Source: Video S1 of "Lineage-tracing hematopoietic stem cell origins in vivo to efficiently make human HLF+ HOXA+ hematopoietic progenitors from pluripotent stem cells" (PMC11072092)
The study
The authors trace the embryonic origin of blood stem cells in mice, and differentiate human pluripotent stem cells (hPSCs) stepwise in culture into blood progenitors, which they then test for the ability to form various blood and immune cell types.

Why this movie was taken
It is a functional (cytotoxicity) assay of natural killer (NK) cells differentiated from hPSC-derived progenitors. About 1,000 OP9-DLL4-IRES-GFP feeder cells (stromal line, constitutive GFP, green) were seeded per well of a 96-well plate; a day later about 10,000 CD56-enriched NK cells were added (no fluorescent label is mentioned for them). Single panel: green fluorescence over a grey transmitted-light image, from an Incucyte. The field is 1.75 x 1.29 mm; scale bar 400 µm. Images were taken hourly for 72 h; the printed clock runs from 0d 0h to 3d 0h, but the file has only about 37 distinct frames, so probably about 2 h per frame. The hPSC line is not stated, and no control without NK cells is shown.

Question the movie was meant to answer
Do the GFP-positive cells change in number, shape or green area during coculture with NK cells, and if so, when?

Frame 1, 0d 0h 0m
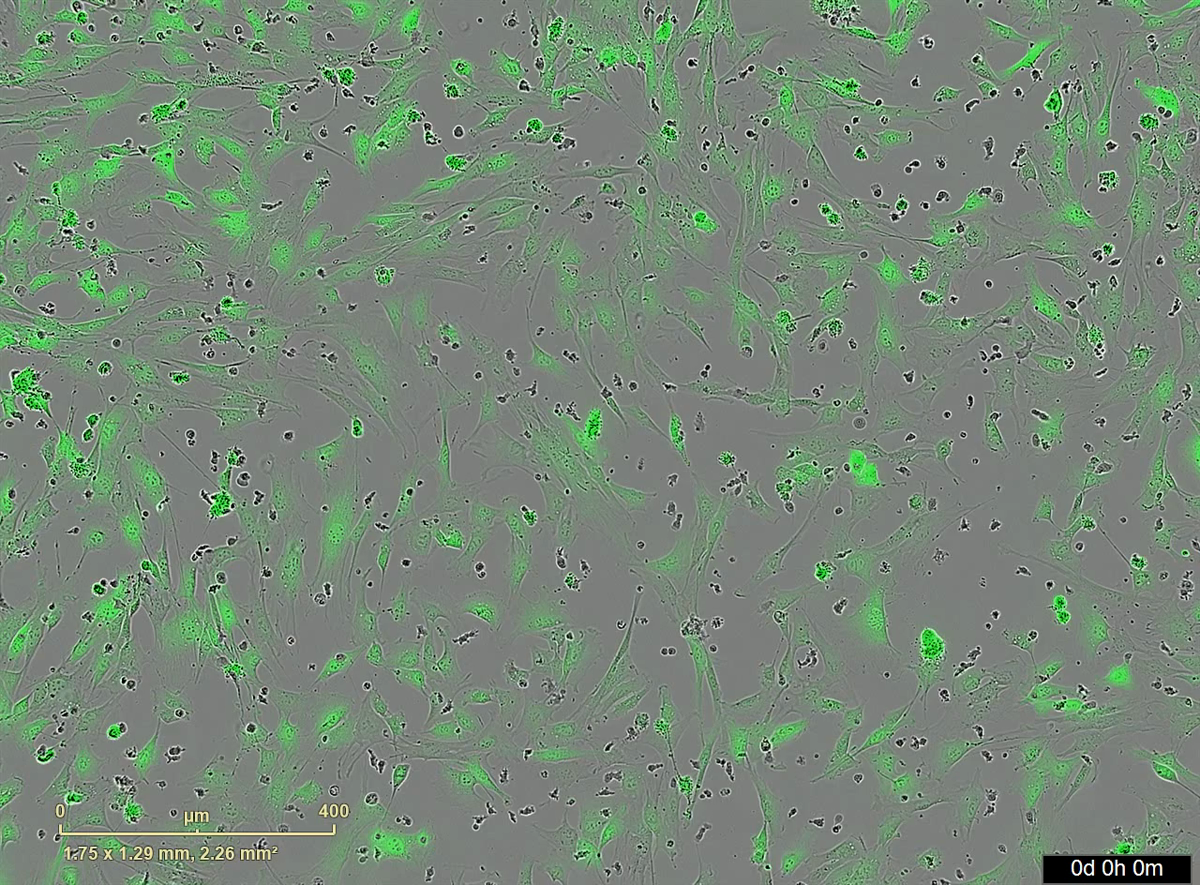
The culture pairs adherent target cells with free-moving killers. OP9-DLL4 feeders are mouse stromal cells whose constitutive cytoplasmic GFP marks intact cells. The small, unlabelled round or irregular cells on and between them are most likely the added hPSC-derived NK cells. In other work, NK cells weigh activating against inhibitory signals at contact. Human NK cells may receive little inhibition from mouse MHC. If activated, they release perforin and granzymes or engage death receptors, so a target rounds up, blebs and eventually loses its cytosol. The assay asks whether these NK cells can do this: killing should turn spread, GFP-filled feeders into rounded remnants and then reduce GFP area.

At the start, most feeders are alive and well attached: flat, spindle-shaped or polygonal, with long processes, forming a loose, incomplete layer. GFP level varies between cells, probably reflecting expression and cell thickness. NK cells are scattered throughout, singly and in small clumps, many touching feeders. The field does not look like ten NK cells per feeder, so local ratios may differ from the seeding ratio.

Some feeders are already compact, intensely GFP-bright and knobbly, often beside small cells. That suggests blebbing and early killing before the first image, but prior stress or death could contribute, and no NK-free control is shown.

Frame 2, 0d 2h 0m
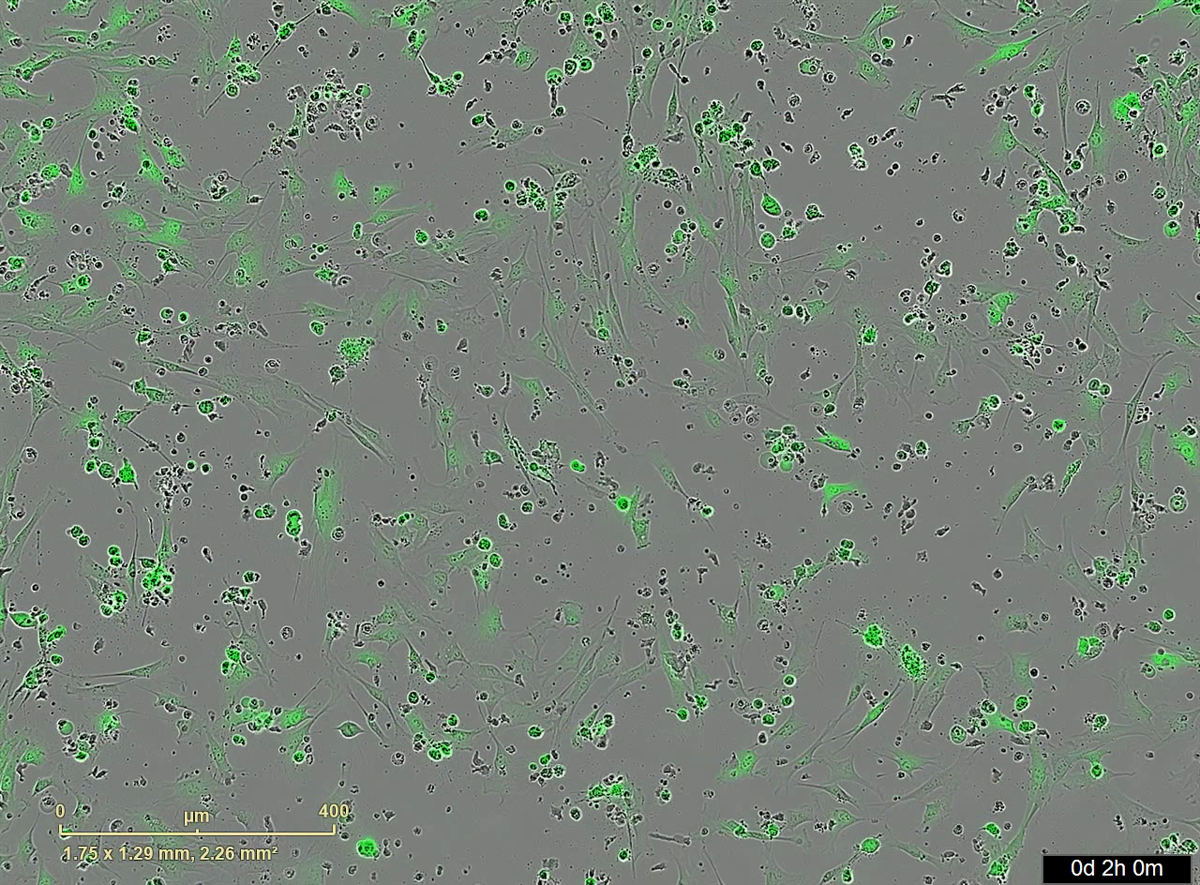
The feeder layer is breaking down rapidly: within two hours many flat OP9-DLL4 cells have retracted, opening wide bare areas where they had overlapped. In their place are numerous compact, rounded GFP-filled bodies, some knobbly, with small fragments scattered between them. Many bodies keep strong GFP, so their membranes probably still hold cytosol. That fits an apoptosis-like death better than immediate lysis: in other cells, granzyme-activated caspases drive actomyosin contraction and dismantle adhesions before the membrane fails.

Small unlabelled cells now gather in clumps on and beside shrunken feeders, consistent with NK cells engaging targets. They also look more numerous, perhaps because more have settled, though dying-cell fragments may add to the count. The speed suggests preformed perforin and granzymes, but the movie cannot show the pathway, and without an NK-free control, stress detachment remains possible.

Killing is incomplete: many feeders remain spread, often with dim GFP, some close to small cells.

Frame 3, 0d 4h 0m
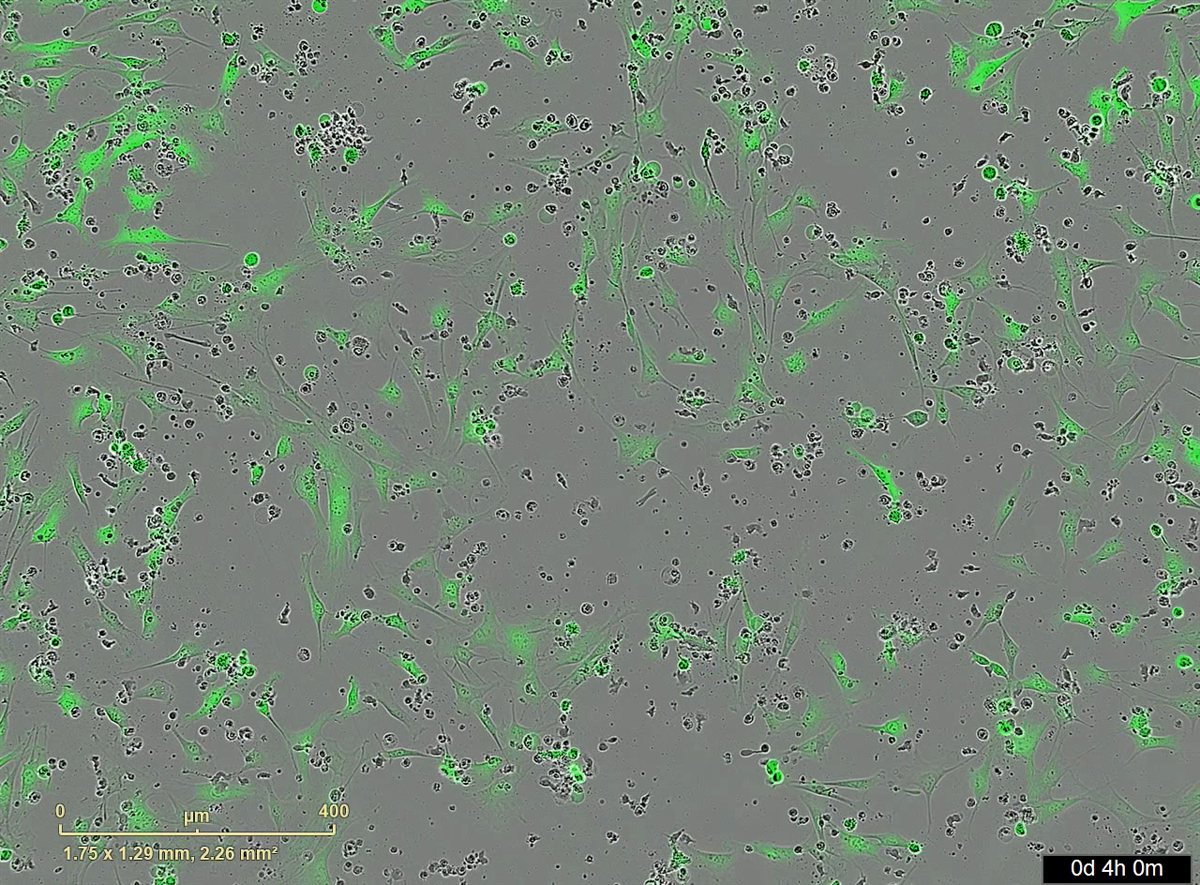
The killing appears to be moving from cell rounding to loss of cell contents. Compact GFP-filled bodies, abundant two hours ago, are now much scarcer, while unlabelled round bodies and debris remain plentiful. Several pale, thin-rimmed spheres beside cell clumps look like swollen membrane blisters. The simplest reading is that many shrunken feeders lost membrane integrity and leaked GFP (secondary necrosis), so some unlabelled bodies may be feeder remnants rather than NK cells. Detached bodies could also have drifted away, and two-hour sampling does not let each one be followed.

Small cells have gathered into tighter clumps, one with GFP-bright rounded bodies at its edge, consistent with NK cells clustering around targets.

Many feeders survive, still spread and with long processes, even beside small cells, and the ground covered by flat cells is about the same as two hours ago. Mass retraction has therefore paused, but feeders have not recovered ground. GFP-positive area has nevertheless risen by almost half, because survivors look brighter. Contraction and thickening may explain some of this, but a broad feeder that stayed flat also brightened by about 40%, so focus or display probably contributes.

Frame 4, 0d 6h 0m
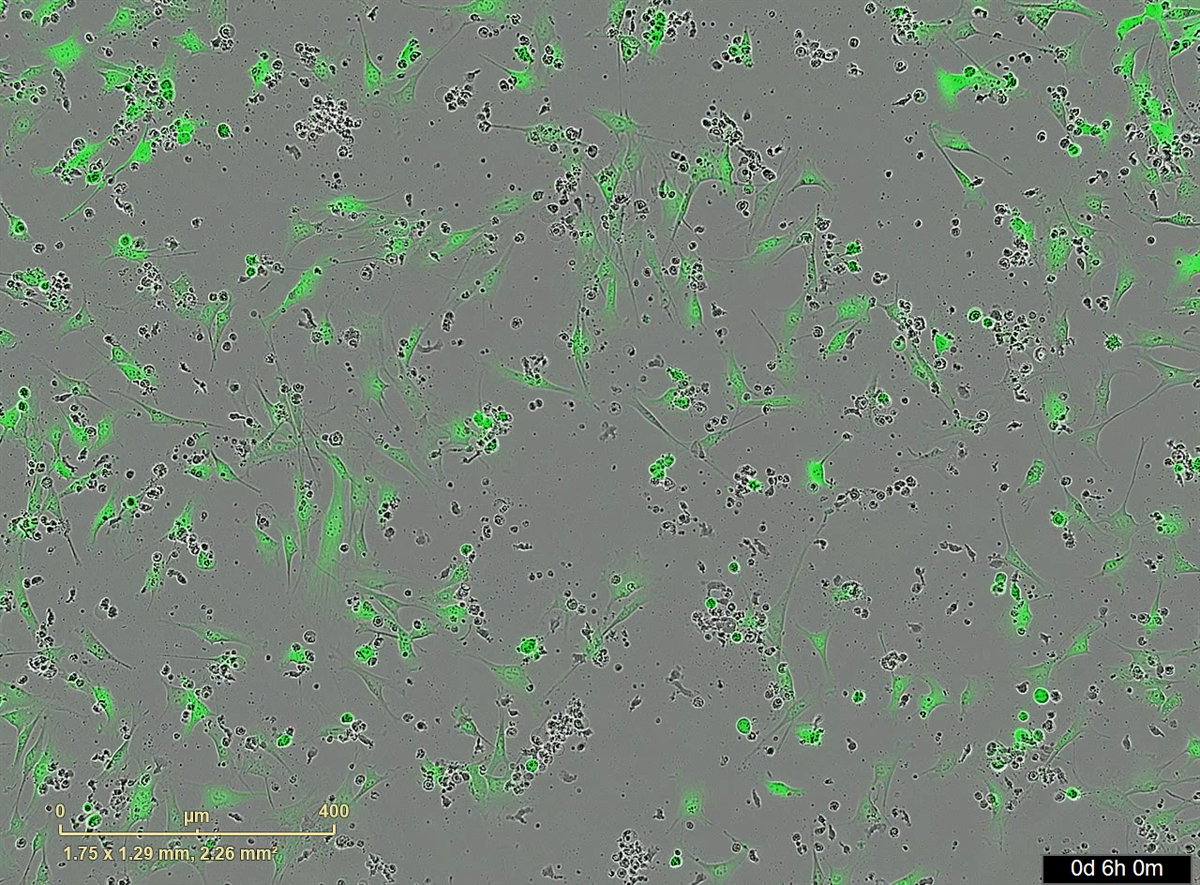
The attack has slowed from mass retraction to piecemeal loss, as small cells concentrate on particular feeders. In the group of broad, GFP-rich feeders that lay close together two hours ago, the flat sheets have given way to narrower or rounded cells with small round cells packed against them. Elsewhere, more small cells sit in tight clumps around GFP-bright bodies. NK cells probably stay at or return to productive contacts, and in other work one NK cell can kill several targets in turn, but hidden feeder remnants could also bulk up these clumps.

One large clump has lost the GFP-bright bodies at its edge while its unlabelled cells remain, as expected if dead targets leaked their GFP, though they may have detached. A pale blister beside a small cell persists in place, so this membrane remnant is fairly stable.

Many feeders still hold on: one broad, dim feeder barely changes despite touching small cells, so contact alone does not mean rapid death.

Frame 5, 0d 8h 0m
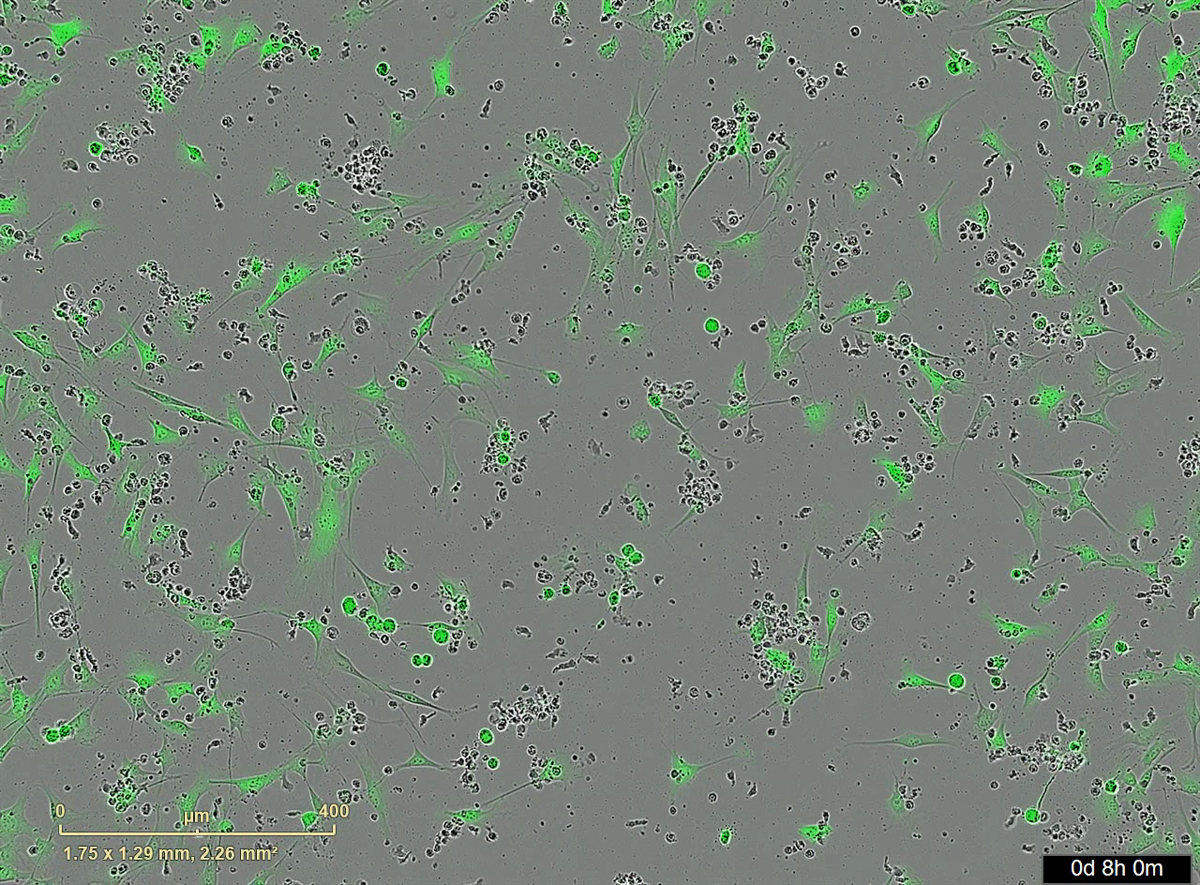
The coculture has settled into slow, scattered turnover: a few feeders are lost while most survivors stay attached, crawling and reshaping. Two knobbly GFP-filled bodies beside a thin feeder are gone, and unlabelled round bodies now sit there, fitting membrane failure and GFP leakage, though the remnants may have drifted off. Another isolated knobbly body has vanished without an obvious remnant.

Several smooth, round, GFP-bright cells now stand out, some in equal-sized pairs. They could be newly rounded NK targets, but smooth outlines and pairing also suit feeders rounding up to divide, so my earlier reading of compact GFP-bright bodies as dying should apply mainly to knobbly ones.

Large clumps of small cells persist but appear to have shifted in different directions, suggesting loosely attached, probably motile NK groups mixed with debris. Many feeders remain spread beside them, including the broad, dim one noted earlier. Survivors may resist killing, or active NK cells may be limiting or temporarily exhausted.

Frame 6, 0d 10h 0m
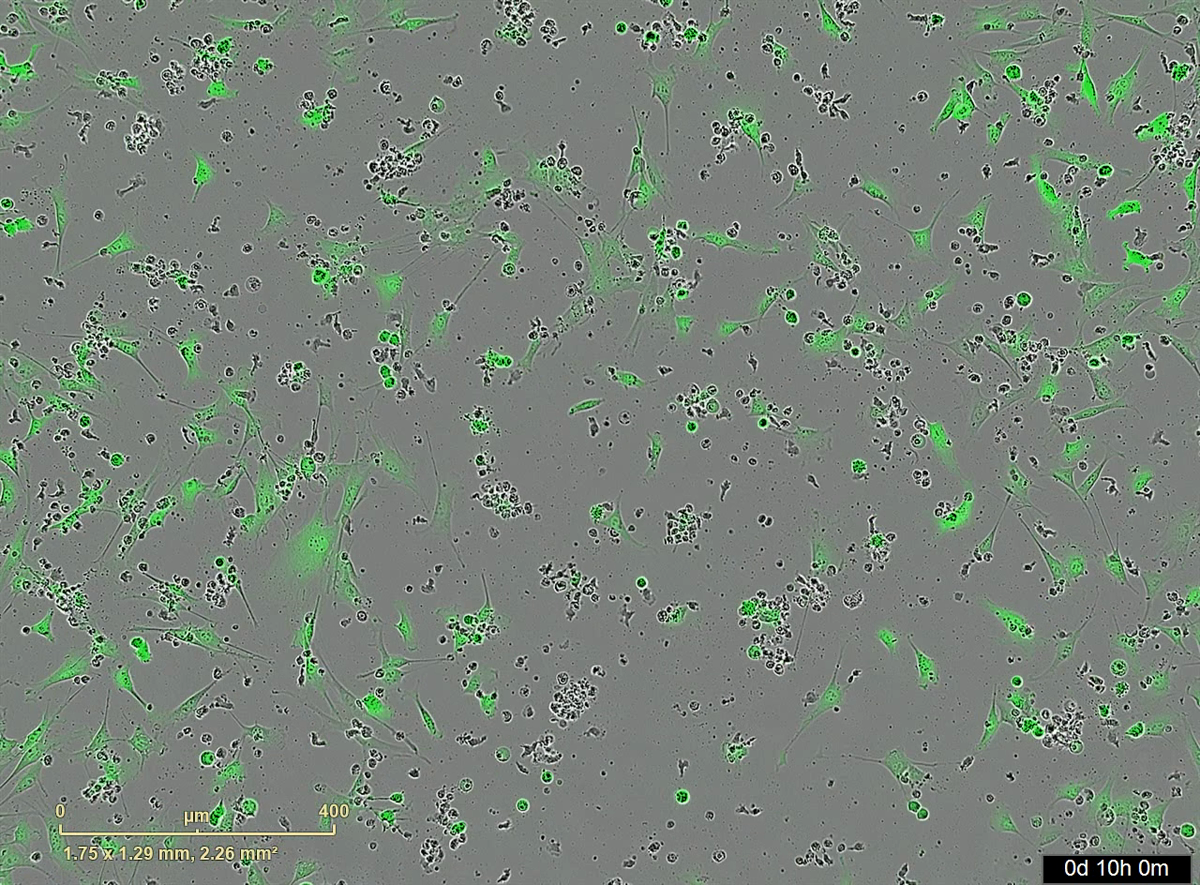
Killing continues cell by cell, but the surviving OP9-DLL4 feeders are clearly motile and may be partly replacing losses. At the upper right, two similar-sized, GFP-intense, compact cells with short protrusions lie near where a broad, bright feeder spread two hours ago. They could be its daughters after division, or feeders that contracted while moving or under attack. Neither is knobbly or packed with small cells, so their compact shape alone does not show death, and neither can be traced with certainty. A knobbly GFP-filled body stands isolated in bare space, as expected for blebbing before membrane failure, and the large lower-right-of-centre clump now holds rounded GFP-bright bodies where a flatter feeder had lain.

Most of the smooth, round GFP cells seen at 8 h are no longer in place, including one pair at lower left, and spread feeders now lie nearby. That fits rounding for division followed by respreading, though death or drift could also clear them.

The broad, dim feeder noted earlier remains spread among small cells. NK clumps have shifted again, so contact persists without uniform killing.

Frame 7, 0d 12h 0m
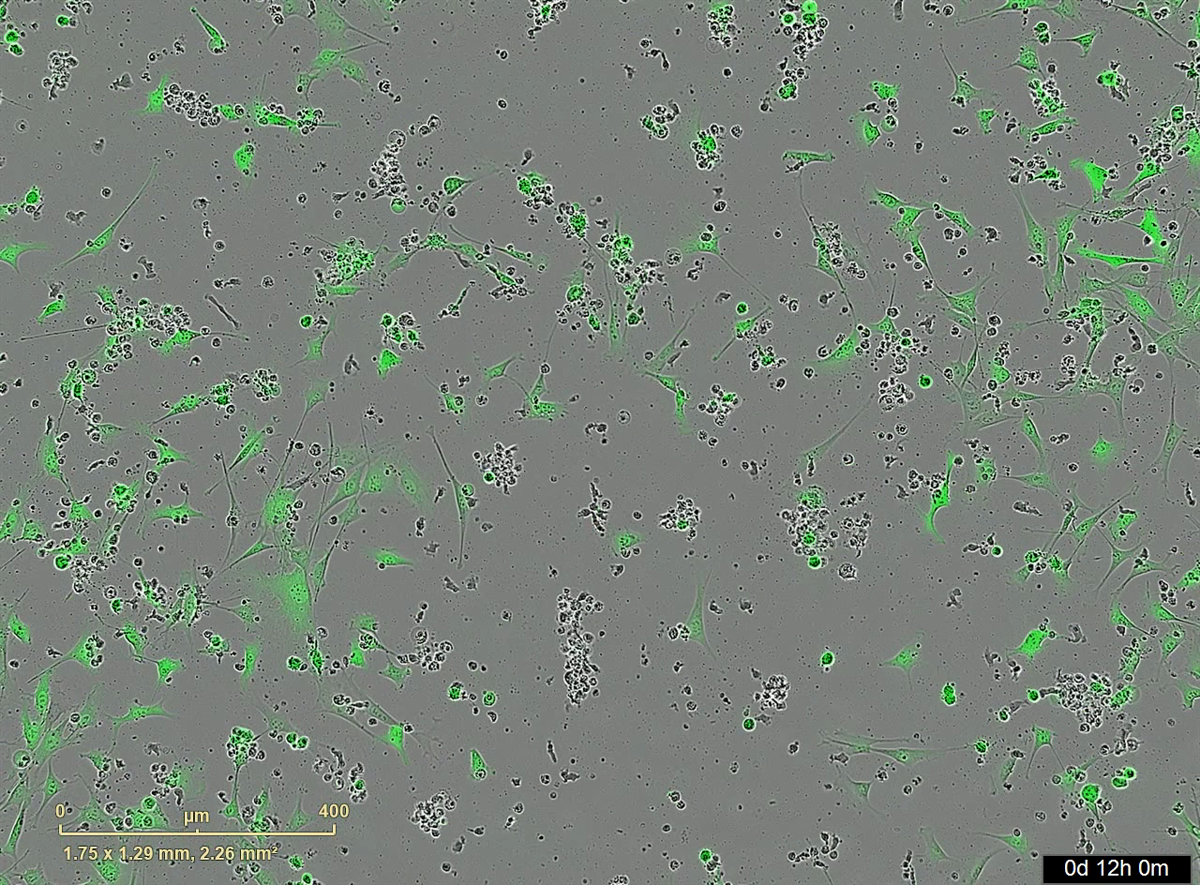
Feeder loss is speeding up in the middle of the field, where GFP-positive area has fallen by over a third in two hours, while the left and right sides have hardly changed. The clearest loss is in the upper-middle feeder group: its broad, thin sheets have given way to narrow strands and small, knobbly GFP-filled bodies packed among small unlabelled cells, consistent with contraction and blebbing under NK attack. At lower left, another knobbly GFP cluster studded with small cells now sits where no such cluster stood before, probably a newly engaged feeder.

Elsewhere, feeders look viable. The broad, dim feeder seems to have moved several tens of micrometres but is still flat, so it is probably actively migrating. Near the two compact, GFP-intense cells at upper right there are now elongated, spread cells of similar brightness. The pair probably survived, with contraction during division or migration as the likeliest cause of their shape.

The large lower-middle clump and a looser cluster just above it have given way to a single column about 160 µm long. They probably joined, so NK aggregates remain loose and changeable.

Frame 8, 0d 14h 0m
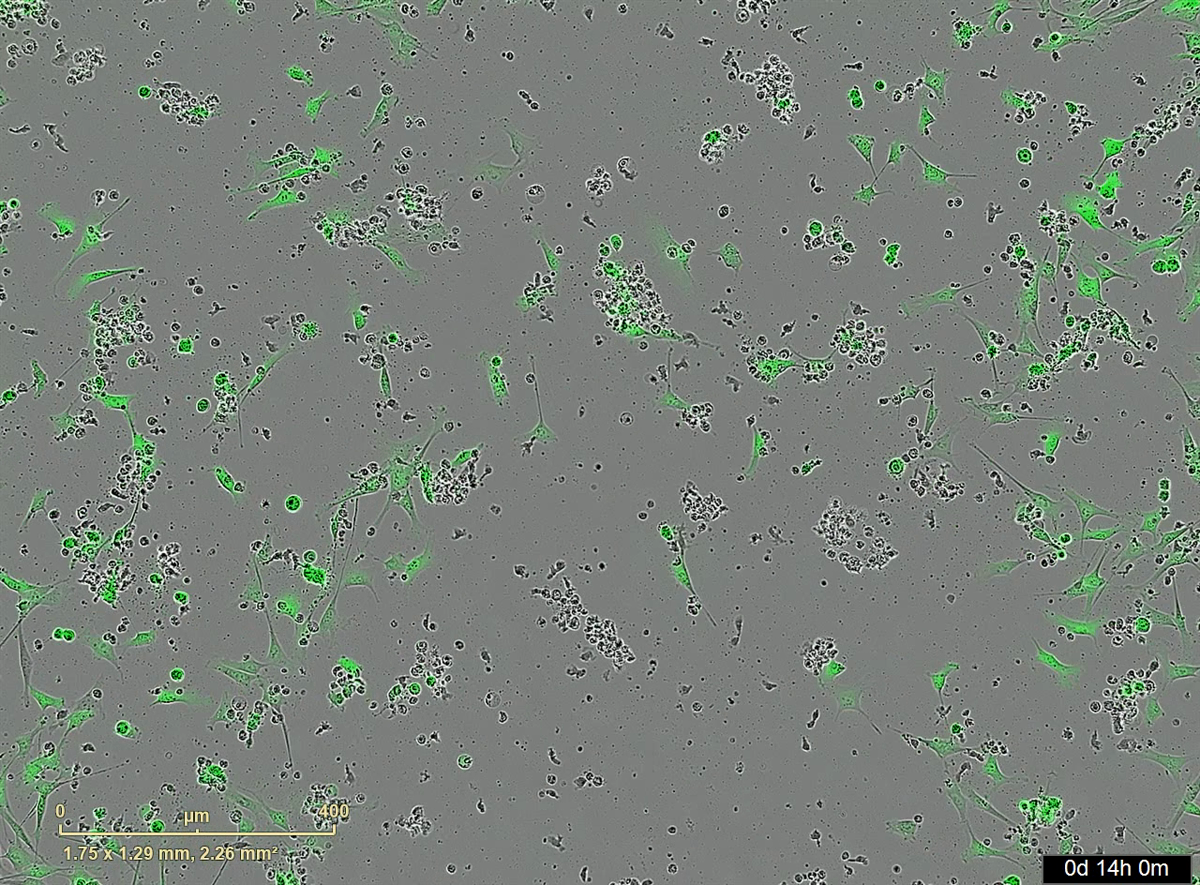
Feeder loss has picked up again across the whole field: GFP-positive area has fallen by about 30% in two hours, on the left, in the middle and on the right, and the ground covered by flat cells has shrunk by a similar fraction. This looks like a second wave of killing, in which NK cells break up groups of feeders that had held together. In the right-hand network, several thin, interlinked feeders have given way to bare space, and a chain of small cells is packed around GFP-bright fragments. Nearby, an elongated feeder already carrying small cells is no longer there; rounded and knobbly GFP bodies lie close by, consistent with contraction and blebbing. The upper-middle group has collapsed into one dense mixed clump.

The broad, dim feeder I had followed is no longer recognisable: smaller, brighter GFP cells occupy its area, so it may finally have contracted, though migration cannot be excluded. Its long survival suggests that some contacts kill only after hours, or that repeated hits are needed.

Not all rounding looks lethal: smooth, equal-sized GFP pairs at upper right and lower left suit feeder division. Bright, spread feeders persist at upper right, so loss remains uneven.

